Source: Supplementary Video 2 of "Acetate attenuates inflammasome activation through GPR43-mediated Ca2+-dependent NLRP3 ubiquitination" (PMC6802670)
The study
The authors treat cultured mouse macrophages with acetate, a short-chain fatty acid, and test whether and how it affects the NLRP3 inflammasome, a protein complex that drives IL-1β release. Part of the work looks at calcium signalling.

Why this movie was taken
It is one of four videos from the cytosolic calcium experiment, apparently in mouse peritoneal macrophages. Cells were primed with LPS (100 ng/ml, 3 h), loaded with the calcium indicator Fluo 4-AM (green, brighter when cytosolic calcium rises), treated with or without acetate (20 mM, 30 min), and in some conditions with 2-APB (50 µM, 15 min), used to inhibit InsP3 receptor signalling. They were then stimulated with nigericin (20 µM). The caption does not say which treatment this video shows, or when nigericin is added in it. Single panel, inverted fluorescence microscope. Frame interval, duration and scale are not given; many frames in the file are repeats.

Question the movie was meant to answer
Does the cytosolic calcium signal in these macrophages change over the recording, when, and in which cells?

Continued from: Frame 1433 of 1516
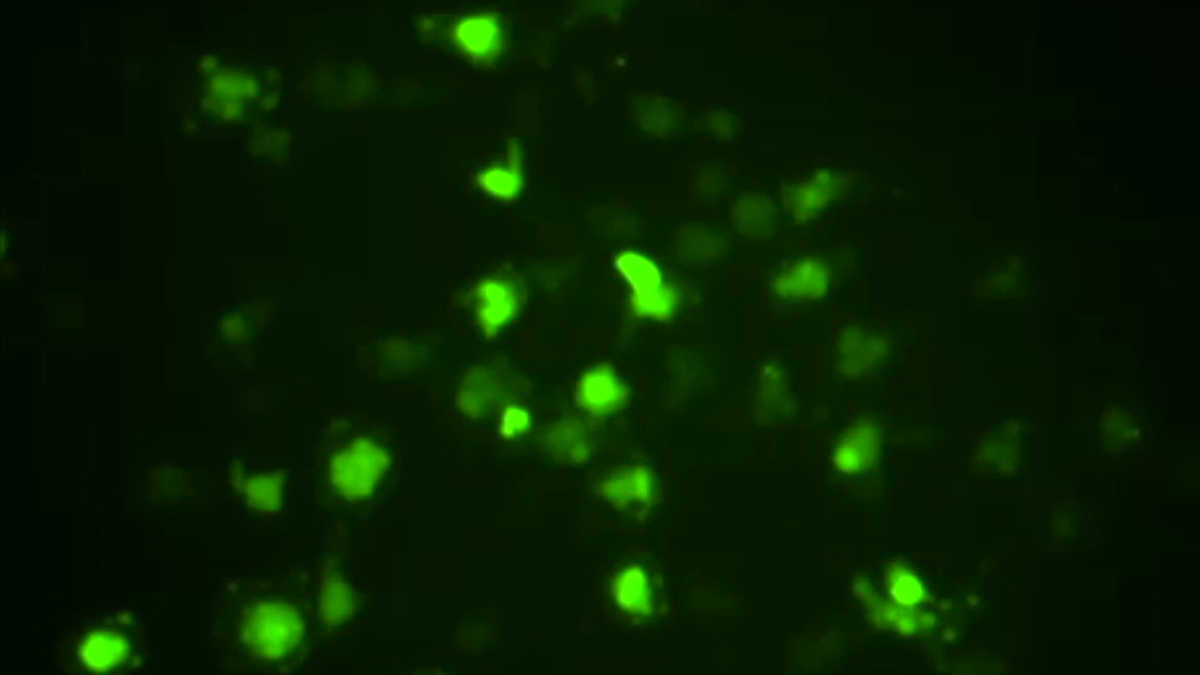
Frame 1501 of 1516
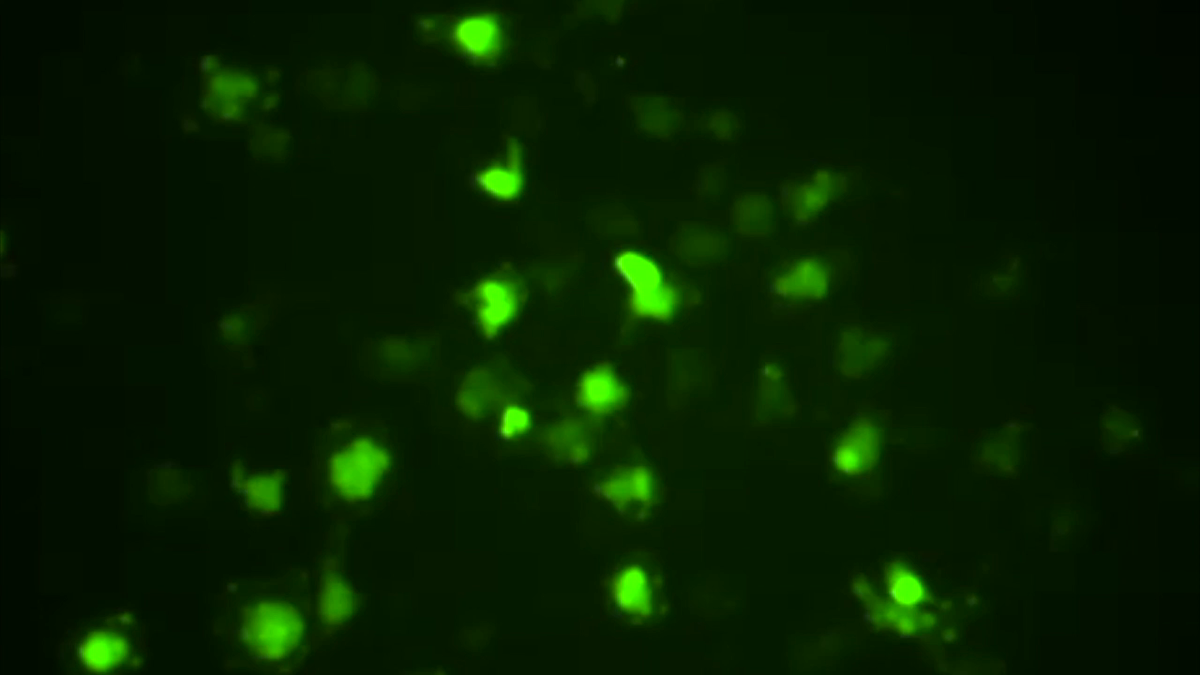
The macrophages end the recording still divided, with slow Fluo-4 loss continuing in a few moderate cells and no renewed calcium rise. The lobed cell right of centre and the large elongated cell at the upper right dim by about a tenth or a little more, and the beaded upper-left cell, the triangular cell and the small cell at the left dim slightly. The faintest cells show no measurable change here, though a signal so close to background could hide one. The losses are small, so bleaching is harder to exclude than for the earlier, larger drops in single cells. The triangular cell's tip still outlasts its body, which again suggests a separate compartment or a thicker bleb.

The round central cell and the compact cell with its joined partner stay high, probably with raised calcium and retained dye, though near-saturation could hide decline. The elongated cell, once as bright, has fallen below its own starting level. Blebs and lobes persist without visible bursting. Overall, the cells answered nigericin with a delayed and fairly synchronous calcium rise, then left the plateau individually. Whether they cleared calcium or leaked dye remains unresolved.

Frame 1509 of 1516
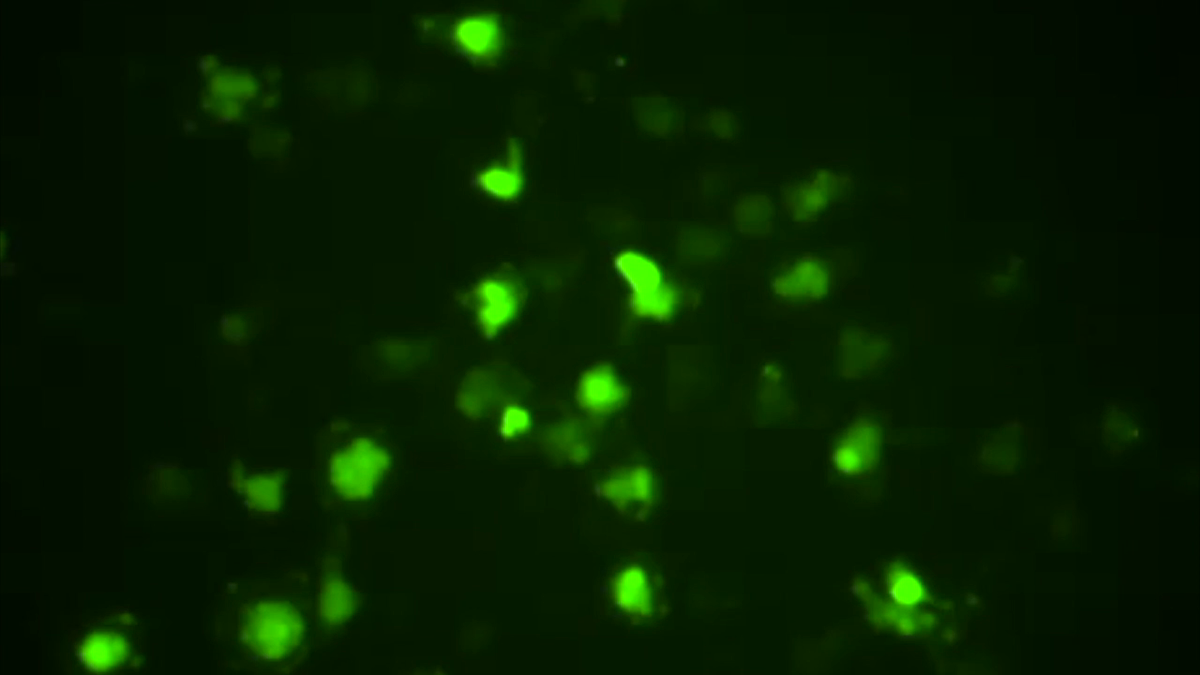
The macrophages do not visibly change in these last frames: no cell starts a new calcium rise, leaves the plateau or bursts, and the blebs and lobes keep their form. The round central cell, the compact cell and its joined partner stay bright, and the triangular cell's tip still outlasts its body. With so many repeated frames, this stillness cannot show that calcium clearance or dye escape has ended.

The faintest cells, such as the one just right of the round central cell, blur into blocky patches, which is compression acting on a signal near background rather than a sign of further calcium or dye loss. The recording closes with some cells probably still holding raised calcium beside others whose dye is either gone or no longer binding much calcium.

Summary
Macrophages keep cytosolic calcium low by pumping it out of the cell and into the ER, so release from stores or entry from outside raises Fluo-4 signal. In the primed baseline (frames 1-193), the cells differed in brightness and a few showed independent, passing calcium changes. Just after the nigericin label (frame 201) nearly all cells dimmed, to about 60% of baseline by frame 232. Similar dips follow nigericin in the acetate and 2-APB companions, so handling or dye acidification may explain much of it. A few cells then led, and most of the rest reached half of their rise within about 35 frames of each other, near frame 300. By frame 585 the population was near a plateau. Nigericin exchanges potassium for protons, so calcium probably rose indirectly, through stores, entry or both.

Many cells also became knobbly by frame 585, probably by blebbing. The first cell faded before frame 585 and others followed one at a time until almost the end. Thus the rise was tightly grouped but the losses were spread over more than 900 frames. A few cells, including one below the lobed right-of-centre cell, kept brightening long after most had peaked. No bursting was visible. Calcium clearance, slow dye escape and bleaching may all contribute. Real durations are unknown.

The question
The movie answers this well for Fluo-4 signal. Every measured cell brightens between frames 232 and 394, typically reaching about three times its baseline at its peak. The round central cell and the dim partner of the brightest compact cell rise strongly; the compact cell is too near saturation to judge. Later losses differ: the upper-middle cell is nearly gone by frame 1053, the knobbly cell toward the right edge by frame 1509, and the large elongated cell only starts to fall after about frame 1125. The round central cell stays bright.

The other three videos are labelled acetate, acetate plus 2-APB, and 2-APB, so this is very probably the LPS-plus-nigericin control. All four show a rise: the median peak is about 3.1 times baseline here, 2.4 with acetate, 2.3 with both and 3.0 with 2-APB alone. These are single fields, partly saturated, with unknown display settings. The strong rise with 2-APB does not support an essential InsP3-receptor step. The rise probably reports calcium; the later decline need not.

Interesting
1. About half of the measured macrophages end below their own baseline, including the upper-middle, knobbly and large elongated cells, while background haze grows from about frame 500 almost to the end. Dye may escape through leaky membranes; bleaching and acidification are alternatives. Nearly all cells end below baseline in the two acetate videos but few do with 2-APB alone, so signal loss may depend on treatment. Confidence is moderate for dye escape, low for the treatment effect. Propidium iodide, a calcium-insensitive dye such as calcein and gasdermin D-deficient cells, with known frame intervals, would test this.

2. Starting brightness does not predict fate: across 45 cells, baseline and final signal are hardly related. The knobbly cell starts bright and fades, while the compact cell's dim partner brightens and stays bright. Cells may differ in pumping, membrane repair or inflammasome activation. Confidence is high for the divergence, low for its cause. Tracking each cell with an ASC reporter, a ratiometric calcium indicator and a death dye would test this.

3. Surface beads persist as signal falls, and the large cell near the lower left keeps a faint, dotted rim around a bright core. In one cell a rounded bright end appears after frame 585 and brightens until about frame 1300. Lasting cortical detachment, retraction or swelling is possible, though a few beads were already visible at frame 1. Confidence is moderate to low. Membrane and actin labels, with calcium chelation or ROCK inhibition, could separate these.

